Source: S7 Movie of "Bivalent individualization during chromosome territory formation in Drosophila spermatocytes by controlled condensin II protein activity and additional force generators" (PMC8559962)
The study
The authors use time-lapse imaging of Drosophila melanogaster spermatocytes to ask how chromosomes are arranged in the nucleus before the first meiotic division (M I), and test what condensin II proteins and the system that links homologous chromosomes do in it.

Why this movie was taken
It shows a live spermatocyte from a male lacking normal Cap-D3, a condensin II protein (Cap-D3 EY00456 over a deficiency), from late S6 (the last stage before M I) into M I. The homolog-linking system is not mutated here. Green: Cenp-A/Cid-EGFP, centromeres. Magenta: His2Av-mRFP, chromatin, plus weak diffuse signal throughout the nucleus. Single panel, maximum intensity projection of a confocal z stack, about 45 s between stacks. The clock (min:sec) runs from 0:00 to 48:00. At 00:00, 27:09, 32:29 and 36:51 time pauses and the view turns 360° horizontally, then vertically; this is not cell movement. Magenta display was adjusted over time, so its brightness is not quantitative. Scale bar 3 µm.

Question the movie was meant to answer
How are chromatin and centromeres arranged in space as this mutant cell enters M I?

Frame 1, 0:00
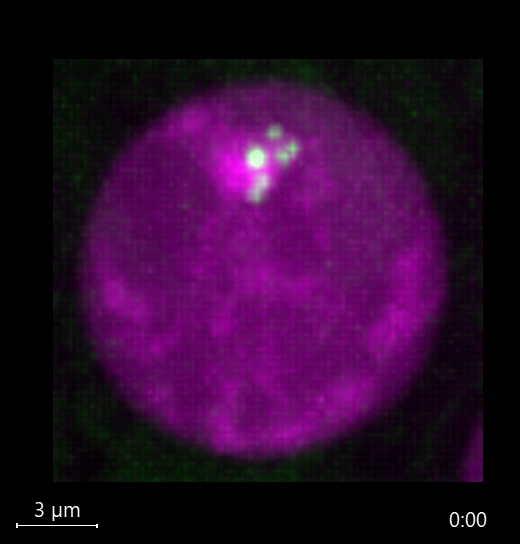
A Drosophila primary spermatocyte carries four chromosome pairs: X–Y, the large autosomes 2 and 3, and tiny 4. Male flies make no crossovers, so dedicated linker proteins such as SNM, MNM, UNO and Tef hold homologs together until anaphase I. In normal spermatocytes, chromatin sorts into separate territories against the nuclear envelope, one for each large pair, and each later condenses into a bivalent. Condensin II, which folds chromatin and helps disentangle chromosomes, is known to support that sorting. This cell lacks normal Cap-D3 but keeps its homolog linkers, so the movie tests whether bivalents can still become individual bodies at M I.

The cell is still in late prophase: diffuse His2Av fills a round nucleus about 13 µm wide and stops at a sharp boundary, so the envelope is probably intact. The chromatin is uncondensed, spread in faint patches at the periphery and in the interior rather than in three compact territories. Its densest mass, perhaps pooled pericentromeric heterochromatin, lies beside about six resolvable Cid foci, one much brighter, probably several centromeres together. The centromeres thus share one neighbourhood, suggesting that non-homologous chromosomes remain associated, although a projection can superimpose foci at different depths.

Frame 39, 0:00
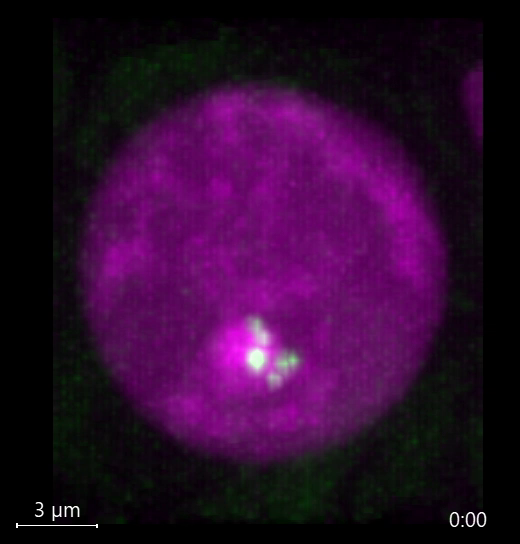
No biological time passes here: the clock stays at 0:00, so the centromeres' apparent move to the opposite side of the nucleus comes only from turning the view.

The turn does weaken the earlier caveat about projection. Seen from the side, all the resolvable Cid foci still sit together in one sector of the nucleus, close to its edge, so their clustering is real in three dimensions. The dense His2Av mass stays against the brightest focus and reaches inward, while several dimmer foci lie farther out, toward the envelope. Depth blur stretches the foci, so direct contact with the envelope, or between centromeres, cannot be established.

In spermatocytes at this stage, homologous centromeres are typically separate while sister centromeres stay together, giving up to eight foci. About six foci would therefore fit some centromeres being merged. The remaining chromatin still forms diffuse patches at the periphery and in the interior, with no three clearly separated territories from any angle. Centromeres of different chromosome pairs are probably being held close together, as expected if condensin II normally helps separate them.

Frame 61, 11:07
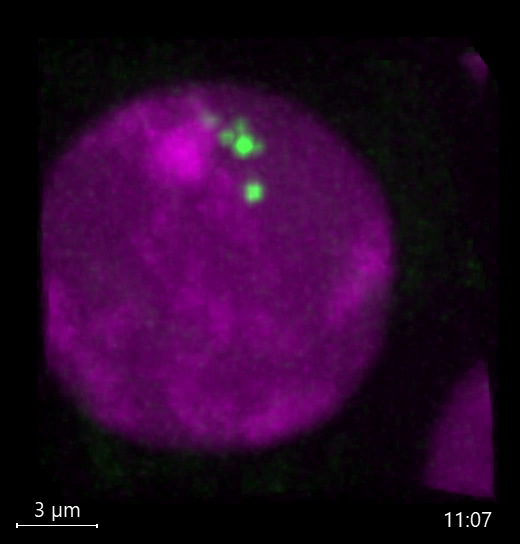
The centromeres stay grouped while the cell remains in late prophase, but they shift within the group. Two dim Cid foci on the inner side of the cluster, about 1.1 and 1.5 µm from the brightest one at 0:00, give way to a single brighter focus by 4:38. Two centromeres may have come together there, or one may now lie in front of the other. That inner focus then sits about 1.3 µm from the brightest at 4:38, 1.7 µm at 8:32 and 1.6 µm now. The cluster's shift across the nucleus at the start of the interval comes from the end of the view rotation.

Until 9:49 the dense His2Av mass touches the brightest focus, as expected for pericentromeric heterochromatin shared by several centromeres. The roughly 2 µm gap between them at 11:07 is not biological: in this one stack the His2Av image, neighbouring nucleus included, is displaced by about 1.4 µm while Cid is not.

The foci still share one sector, so the associations hold despite slow movement, which chromatin mobility or slight turning of the nucleus could cause. His2Av still fills a sharply bounded, roughly 13 µm nucleus without condensed bivalents, so M I condensation is not yet evident.

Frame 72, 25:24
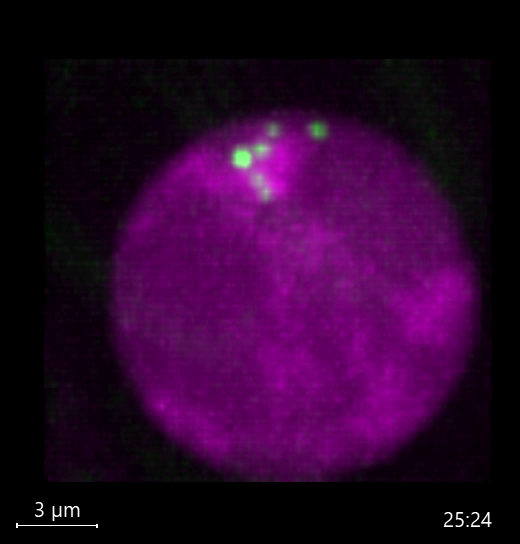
The cell is still in late prophase, but its chromatin may be starting to gather for M I. A peripheral patch that lay as a thin crescent along the envelope until about 20:12 becomes shorter and thicker and reaches inward by 25:24. Early condensation pulling chromatin together would do this, although turning of the nucleus could also present the patch more face-on. His2Av still fills a sharply bounded nucleus, so the envelope has probably not yet opened.

The dense mass lies among the centromeres throughout, from 12:25 on, so pooled pericentromeric heterochromatin remains its likeliest identity. Condensin II null spermatocytes are known to keep a residual, stretched chromocenter, the cluster of all the chromosomes' pericentromeric heterochromatin [PMC9359577]. One Cid focus moves from about 1.6 to 3 µm from the brightest between 13:43 and 18:54, then stays there. The bright inner focus, 1.3 to 1.4 µm away until 18:54, appears as two dimmer foci from 20:12 in most stacks, so it probably held two centromeres that now part. About six foci still share one sector, so the cluster has spread without dispersing, as expected if chromosomes remain associated without Cap-D3.

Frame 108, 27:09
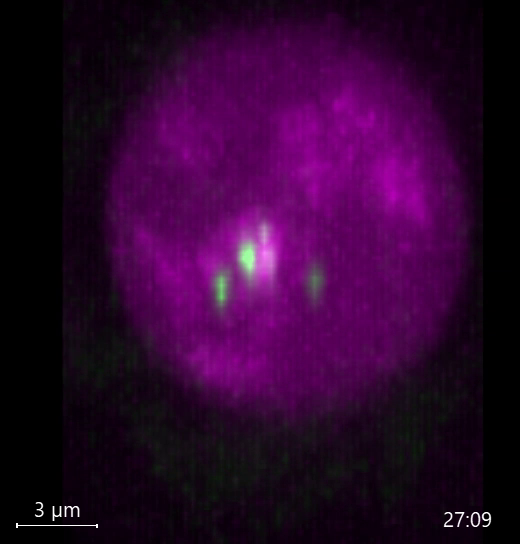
The spermatocyte remains in late prophase, but its chromatin continues to gather. Between 25:24 and 27:09 soft patches narrow into strand-like ones with darker lanes between them, and the thickened patch begins to lie slightly inside the nuclear edge. Condensation is probably starting, although some turning of the nucleus could contribute. His2Av still fills a bounded nucleus, and no compact bivalents appear from any side. After the clock pauses at 27:09, the centromeres' large apparent displacement comes from turning the view.

Some side views show patchy chromatin around a dim core. Because a maximum projection would reveal dense chromatin anywhere along that line of sight, the core must be largely free of it. The "interior" patches noted earlier are therefore probably peripheral chromatin seen face-on. Envelope association thus seems largely kept without normal Cap-D3, whereas the patches still do not resolve into three clear territories.

All visible Cid foci occupy one cap near the envelope, roughly 3.5 µm across when viewed more face-on. The dense mass adjoins the brightest focus and carries fainter ones, but two foci lie outside it. Pooled heterochromatin probably joins only some centromeres, with looser links perhaps holding the others nearby.

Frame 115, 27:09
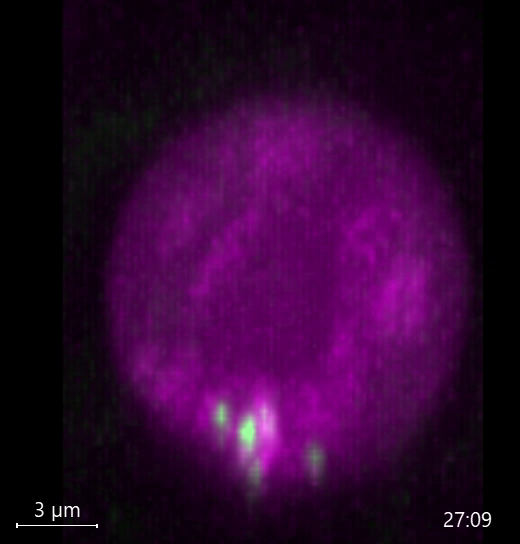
The spermatocyte shows no change over time here, because the clock stays at 27:09 and only the view tilts, but the new angles clarify how its chromosomes are arranged. The centromeres remain grouped in one cap, which lies at the nuclear edge when turned side-on. A weak Cid focus hidden behind the dense mass emerges, giving five clearly resolvable foci, so some of the eight expected centromeres are probably merged.

The dense His2Av mass still touches the brightest focus, and a faint chromatin strand seems to run from it toward the most distant focus, about 2.6 µm from the brightest one. This tentatively supports the looser links suggested earlier, although blur could mimic one.

His2Av patches again surround a dim core, extending from the centromere cap along the periphery without gaps that would mark three territories. Uncondensed chromatin from different pairs thus probably remains connected without normal Cap-D3, perhaps through shared pericentromeric heterochromatin.

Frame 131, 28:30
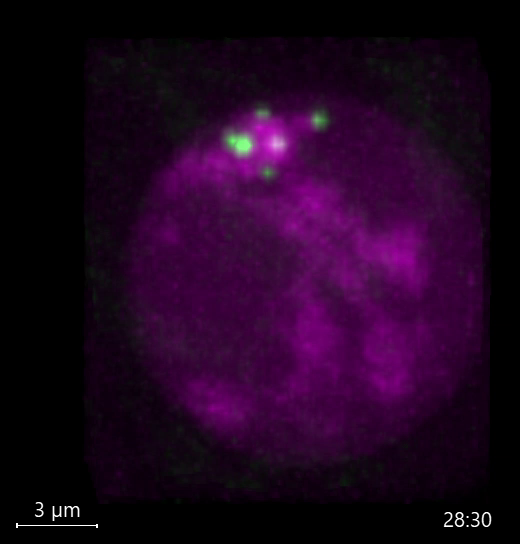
The spermatocyte now moves out of its long late-prophase state toward M I. The reversed position of the centromeres again comes from the view turning back, but once the clock restarts the chromatin gathers further: peripheral patches on the side away from the centromeres thicken and draw inward by roughly 1–2 µm, and darker gaps open around them. Diffuse His2Av falls by about 40% between 27:38 and 28:30, whereas dense chromatin dims by less than 20%, and the pool's edge softens. Unequal loss is hard to explain by a simple display change, so nuclear protein is probably beginning to leak through a loosening envelope, although condensation may draw in some His2Av.

One Cid focus closes on the brightest from about 1.1 to 0.5 µm between 27:25 and 28:30, while the brightest focus moves to about 1.3 µm from the centre of the dense mass. Centromeres are thus shifting individually, perhaps under chromatin contraction, or partly through nuclear rotation. They still share one cap, and the gathering chromatin remains largely a branched, connected mass rather than three separate bodies, as expected if untangling is impaired without Cap-D3.

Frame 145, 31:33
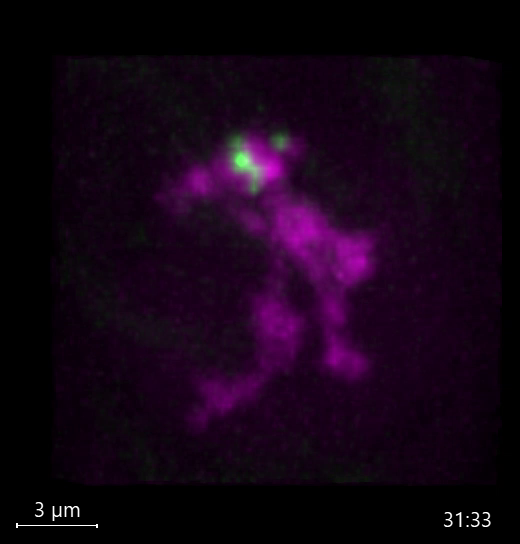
The spermatocyte enters M I: its nuclear envelope becomes permeable. The diffuse His2Av pool, already reduced but still enclosed at 28:56, is much weaker at 29:36 and has lost its boundary by about 30:02. Display changes could dim the signal, but chromatin stays bright as the boundary vanishes, so the free nuclear protein has probably spread into the cytoplasm. In Drosophila spermatocytes, the envelope opens near the spindle poles but persists laterally through M I [PMC5957430], so this need not mean complete envelope loss.

Chromatin meanwhile condenses from soft patches into sharper, narrower cords. Condensation thus proceeds without normal Cap-D3, perhaps through condensin I. The far patch, which seemed isolated until 30:28, is joined by a strand at 31:07, so chromatin still forms a branched network about 10 µm long rather than three compact bivalents, though overlap in projection may supply some links.

The centromeres draw together at one end: the farthest Cid focus closes on the brightest from about 2.8 to 1.6 µm. Shrinking pericentromeric links could do this; opposing pulls on homologs are not yet evident.

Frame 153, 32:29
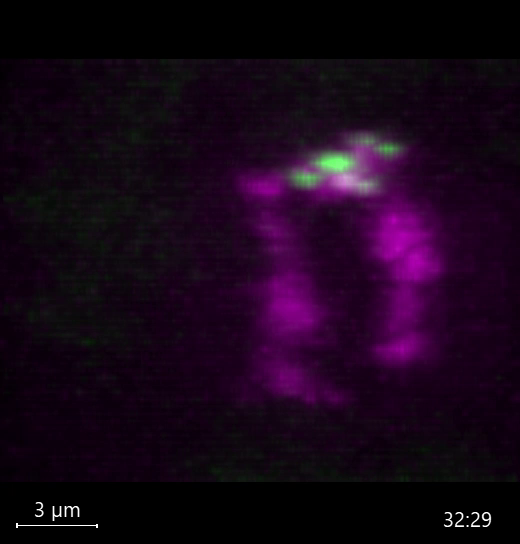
Condensed chromatin now appears as two cords joined mainly through the centromere cluster. The chromosome arms seem to lie apart while the centromeric regions stay together, as expected if pericentromeric links between non-homologs persist without normal Cap-D3. Little changes until 32:12. In the next stack, by 32:25, the cluster shows about five Cid foci and a gap opens between the cords before the view turns, so the chromosomes themselves have rearranged.

After the clock pauses at 32:29, the side view shows the cords roughly 6 and 8 µm long with an empty space of about 2–3 µm between them. The longer one reaches the cluster through a thin strand and a small chromatin patch, the other through a fainter link. The link that seemed to join the cords farther from the centromeres is thus lost or was largely overlap. Two cords are fewer than three large bivalents, so one may contain more than one pair. All the foci remain at one end, with no sign of homologous centromeres being pulled toward opposite poles.

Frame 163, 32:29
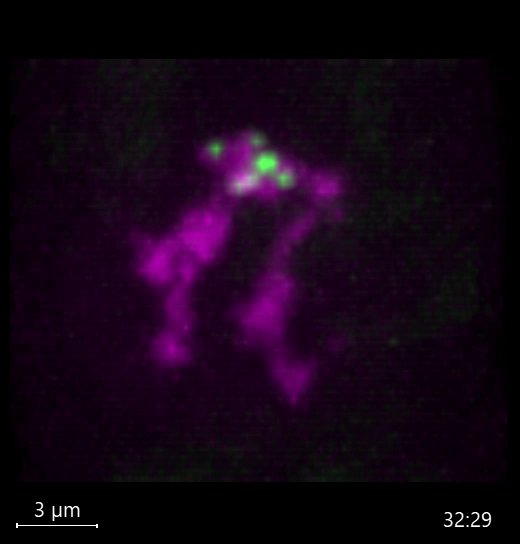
The spermatocyte itself does not change, because the clock stays at 32:29, but the turn shows how its chromosomes lie in depth. The two cords overlap at an intermediate angle, then separate again by up to about 2 µm, while their centromere-facing ends converge on one cluster. The view from the opposite side repeats the starting arrangement in mirror image, so the evidence for separate arms comes from the angles between, where the space between the cords opens and closes as expected for two bodies lying apart.

Five Cid foci are clear, with a possible sixth in an elongated pale spot where Cid overlaps dense His2Av. They span only about 2.8 µm, and chromatin lies between them, as expected if pericentromeric heterochromatin of different pairs remains joined without normal Cap-D3. The longer cord narrows to a thin strand ending in a small patch that has no Cid focus of its own and lies about 1.6 µm from the nearest one. Tension between the cluster and the arms could have stretched this chromatin, though uneven condensation would look similar. All foci still lie at one end of the chromatin, so homologous centromeres show no opposing pull yet.

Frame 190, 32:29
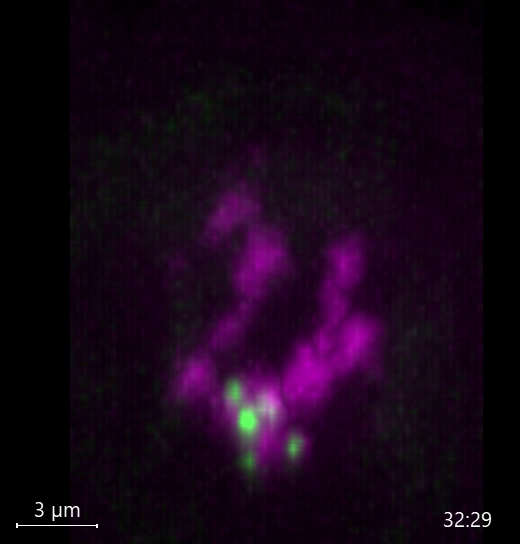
The spermatocyte does not change, because the clock stays at 32:29 and only the view turns, but looking along and around the cords tests whether a third chromosome body was hidden. None appears: the chromatin still forms two lumpy cords, separated for most of their length, plus a small patch and the chromatin among the centromeres. In one steep view the cords seem to touch near the cluster, yet a gap reopens between them, so that contact is probably overlap.

The longer cord's far end hooks sideways toward and past the end of the other cord, so its arms are not laid straight along one axis. Its thick parts, joined by thin strands, could be different pairs strung together or one unevenly condensed bivalent; the X–Y pair might instead lie in the patch or the centromeric chromatin.

All resolvable Cid foci keep to one end, about 3 µm across, so non-homologous centromeric regions probably remain associated without normal Cap-D3.

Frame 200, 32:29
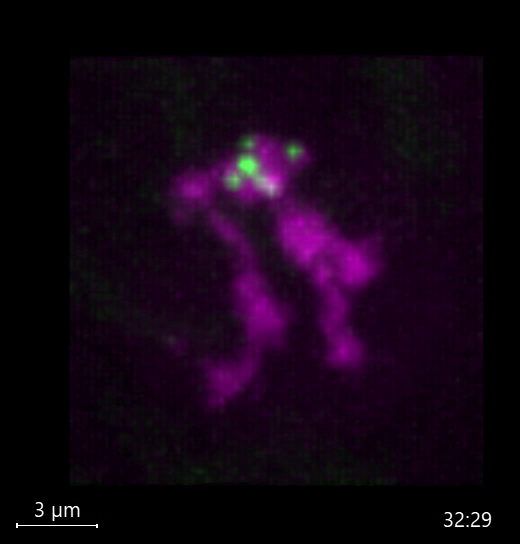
The spermatocyte does not change, because the clock stays at 32:29 and only the view tilts. The chromosomes seem to flip end for end, but opposite views of a maximum projection are mirror images, so only the intermediate angles test the arrangement.

Seen nearly end-on, the cords foreshorten and the Cid foci still occupy a region only about 3 µm across, so their clustering is real in depth too. The thicker cord lies off to one side of the cluster and has no Cid focus within it, although one focus briefly overlies it in projection. Its centromeres are therefore probably in the shared cluster, reached through a faint link, while its arms extend away.

That cord's thick part resolves into two lobes with a thin, knobbed tail. These could be unevenly condensed arms of one bivalent or parts of two pairs still attached, as impaired separation without normal Cap-D3 would allow; His2Av alone cannot tell which.

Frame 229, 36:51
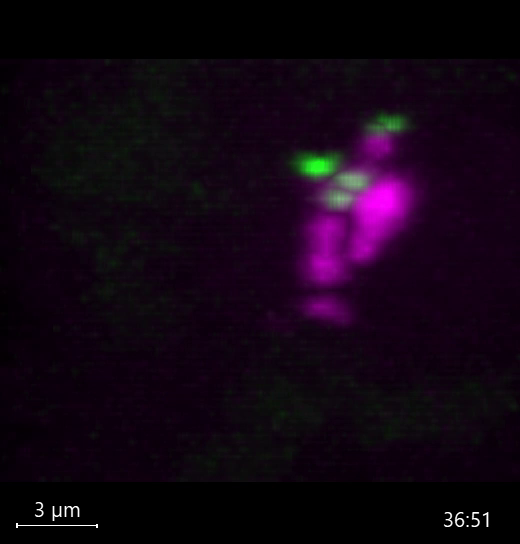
The spermatocyte keeps compacting its chromosomes in early M I, while their centromeric ends stay together. The thicker cord, with its tail, shortens from about 7 µm at 33:38 to 4.5 µm at 36:29 and its two lobes merge into a smoother rod, which favours one unevenly condensed body without ruling out two pairs. The small patch beside the centromeres is absorbed into the other cord, weakening my suggestion that it was a separate X–Y pair. Between 36:40 and 36:50, before the view turns, the chromatin contracts sharply and the far ends of the two cords meet, so that they outline a ring.

The second cord's far end splits off visibly: its link is thin at 33:18 and gone by 33:48. The gap then narrows from about 1.7 to 0.4 µm by 36:50. Because this piece carries no Cid focus and draws back toward the cord, it is probably an arm region still tethered by chromatin too thin to see, although a break is possible.

The Cid foci become better separated from 35:19, perhaps under first microtubule pulls. At the 36:51 pause, the turning view shows the brightest focus projecting beyond the chromatin, and a close pair about 3 µm from it. All still lie toward one end, with no clear separation toward opposite poles.

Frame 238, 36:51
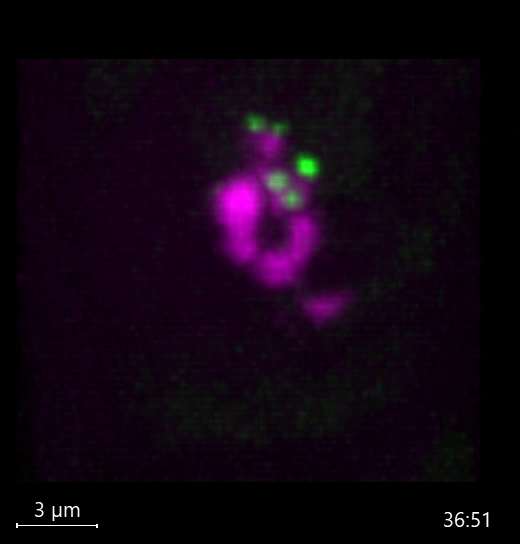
The spermatocyte does not change, because the clock stays at 36:51 and only the view turns, but the angles show that its chromosomes still converge on one shared centromere region. The cords form a ring when seen face-on, yet oblique angles show a narrow gap between them. Their far-end contact may therefore be overlap or at most a fine link, whereas the other cord does curve toward the thick rod.

The five Cid foci stay at one end, within about 3 µm. One close pair, about 0.9 µm apart, caps a small chromatin patch on its outer side; another sits where the two cords meet; the brightest focus lies just outside dense chromatin at face-on and oblique angles. Each pair could be homologous centromeres of one bivalent, with faint chromatin from the patch to the thick rod suggesting a persisting link between different pairs without normal Cap-D3. Cid cannot identify the chromosomes.

The far chromatin piece stays separate as the view turns, so any tether is below detection.

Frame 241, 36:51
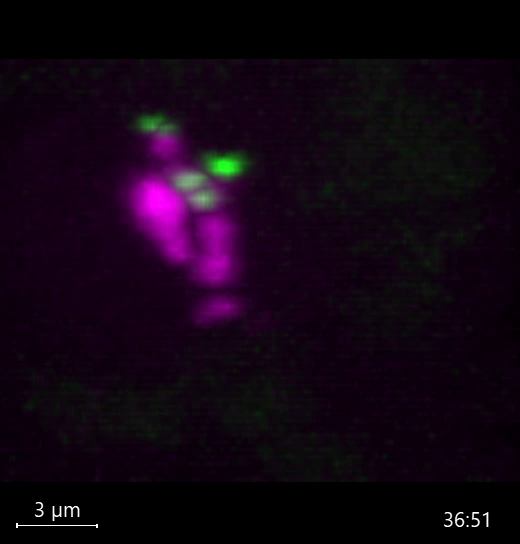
The spermatocyte does not change, because the clock stays at 36:51 and only the view turns. The apparent ring flattens into two nearly parallel cords with a narrow seam between them, so the second cord's bend lies mostly in one plane. The cords' far ends stay very close throughout the turn, so a real contact or a fine chromatin link between them remains possible.

The far chromatin piece now lines up with the end of the curved cord across a narrow dark gap, which fits an arm region of that cord better than an independent chromosome.

The five Cid foci stay at one end, with the brightest about 3 µm from the outer pair. Faint chromatin leads from that pair's patch toward the inner pair, and from beneath the brightest focus to the curved cord. Such links would fit pericentromeric chromatin of different pairs remaining joined without normal Cap-D3, though blur could mimic them.

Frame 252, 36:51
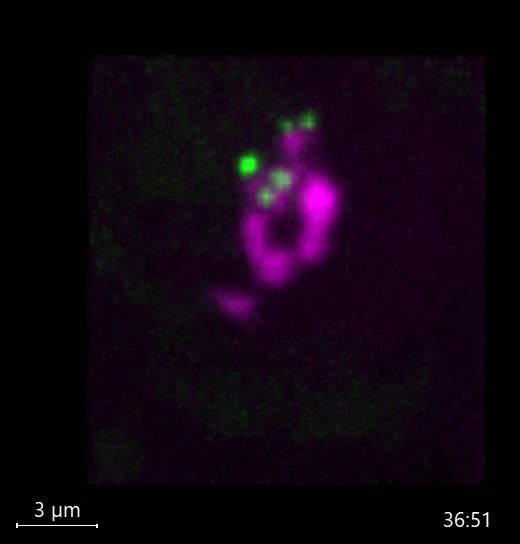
The spermatocyte does not change, because the clock stays at 36:51 and only the view turns, but the intermediate angles clarify how its chromosomes meet. As the two cords open back into an apparent ring, a thin dark seam runs between them toward their far ends. The thick rod and the curved cord are therefore probably separate bodies pressed close together, with at most a fine chromatin link, rather than one continuous loop.

At one oblique angle the five Cid foci stack into a single column, but edge-on the outer pair lies roughly 1.5–2 µm from the brightest focus in depth, with the inner pair between. The centromeres therefore form a loose group in three dimensions, still on one side of the arms, rather than a flat sheet. Seen face-on, where resolution is best, the inner and outer pairs are each about 0.8 µm apart, while the brightest focus stays single, perhaps unresolved centromeres. Faint chromatin surrounds the inner pair and extends toward the outer patch and both cords. This fits pericentromeric links persisting between different pairs without normal Cap-D3, although the opposite face is not independent evidence.

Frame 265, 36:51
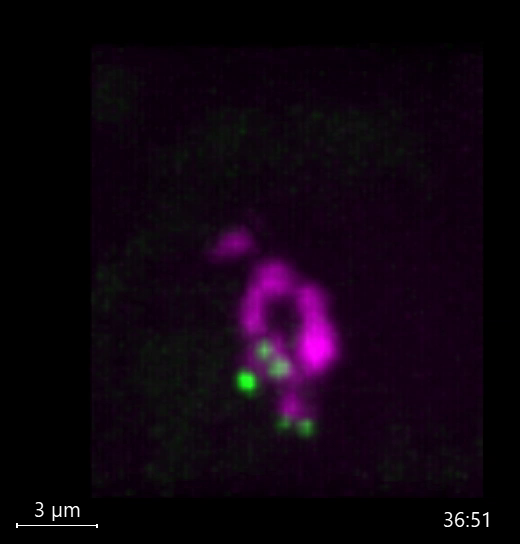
The spermatocyte does not change, because the clock stays at 36:51 and only the view tilts, but looking down the length of the arms shows how its chromosomes line up. The inner Cid pair overlies the curved cord's chromatin, while the outer pair projects onto the inner edge of the thick rod. The outer pair could therefore be the rod's own centromeres, though end-on overlap cannot prove it. A dark gap between rod and curved cord supports two separate bodies. Even looking along the arms, the foci keep within a few micrometres of one another, so close grouping of centromeres from different pairs remains likely without normal Cap-D3.

The far chromatin piece shifts past the curved cord's end during the tilt, placing it roughly 1.5–2 µm away in depth. The real gap is therefore wider than the narrow one I described, which weakens, without excluding, my reading of a tethered arm region.

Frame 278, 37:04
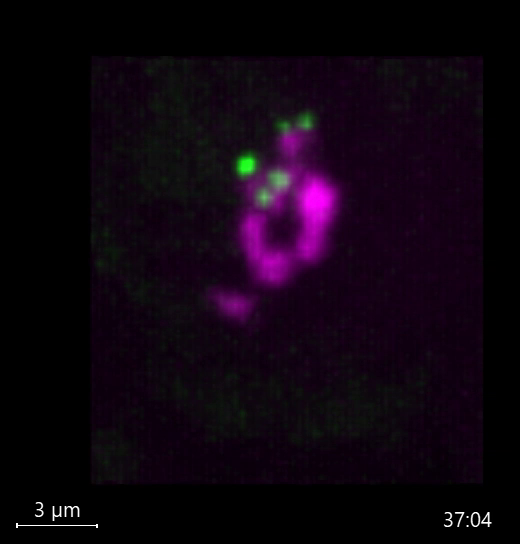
The spermatocyte shows no measurable change: the clock advances only 13 s, less than one stack interval, so the end-for-end reversal comes from the finishing tilt. Its centromeres and chromatin have the same relative positions as before, with the thick rod and curved cord beside the shared Cid cluster, so no bivalent has yet been pulled toward a pole.

The steep angles again set the outer Cid pair apart from the brightest focus in depth, by roughly 1.5 µm, though axial blur makes this approximate. The outer pair's overlap with the rod was therefore partly projection, which weakens its assignment to that body. All foci still lie at one end, so centromeres of different pairs probably remain neighbours without normal Cap-D3, through links that allow some separation. The far piece remains apart, with no visible tether.

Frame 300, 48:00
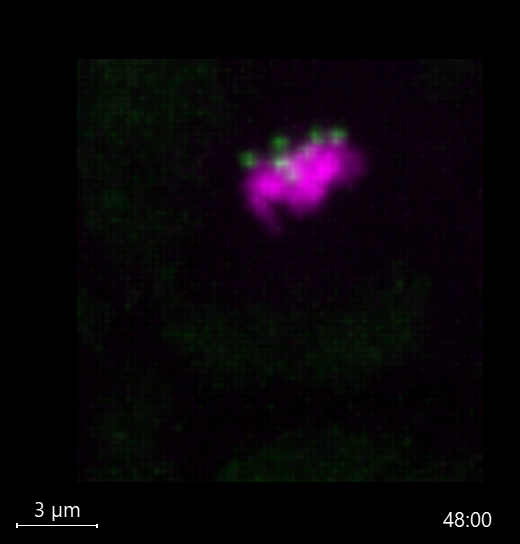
The spermatocyte draws its chromosomes into a single mass, while their centromeres remain on one face of it. Most gathering occurs by 40:33. The far chromatin piece adjoins the curved cord's end in the very next stack, by 37:34, and from 40:03 a protrusion on the same side of the mass is probably that piece, which favours a tethered arm over a break. The gap between rod and cord closes down from 39:03 and fills by about 44:31. Condensation, spindle forces or both could do this. Normal bivalents also congress into one cluster [PMC2562520], so one mass this late does not by itself prove entanglement.

The brightest Cid focus elongates at 42:02 and resolves by 43:02 into two dimmer foci, 0.8 µm apart then and 1.3 µm at 48:00, so it held unresolved centromeres, as suspected. At least six foci now span 3.4 µm, perhaps spread by microtubule pulls. Some 18 minutes after the envelope became permeable, none lies on the opposite face. In normal spermatocytes all bivalents are bi-oriented by about 15 minutes on average [PMC5957430], so this looks late. Centromeres of different pairs thus probably remain associated without normal Cap-D3, without visible bipolar orientation or anaphase.

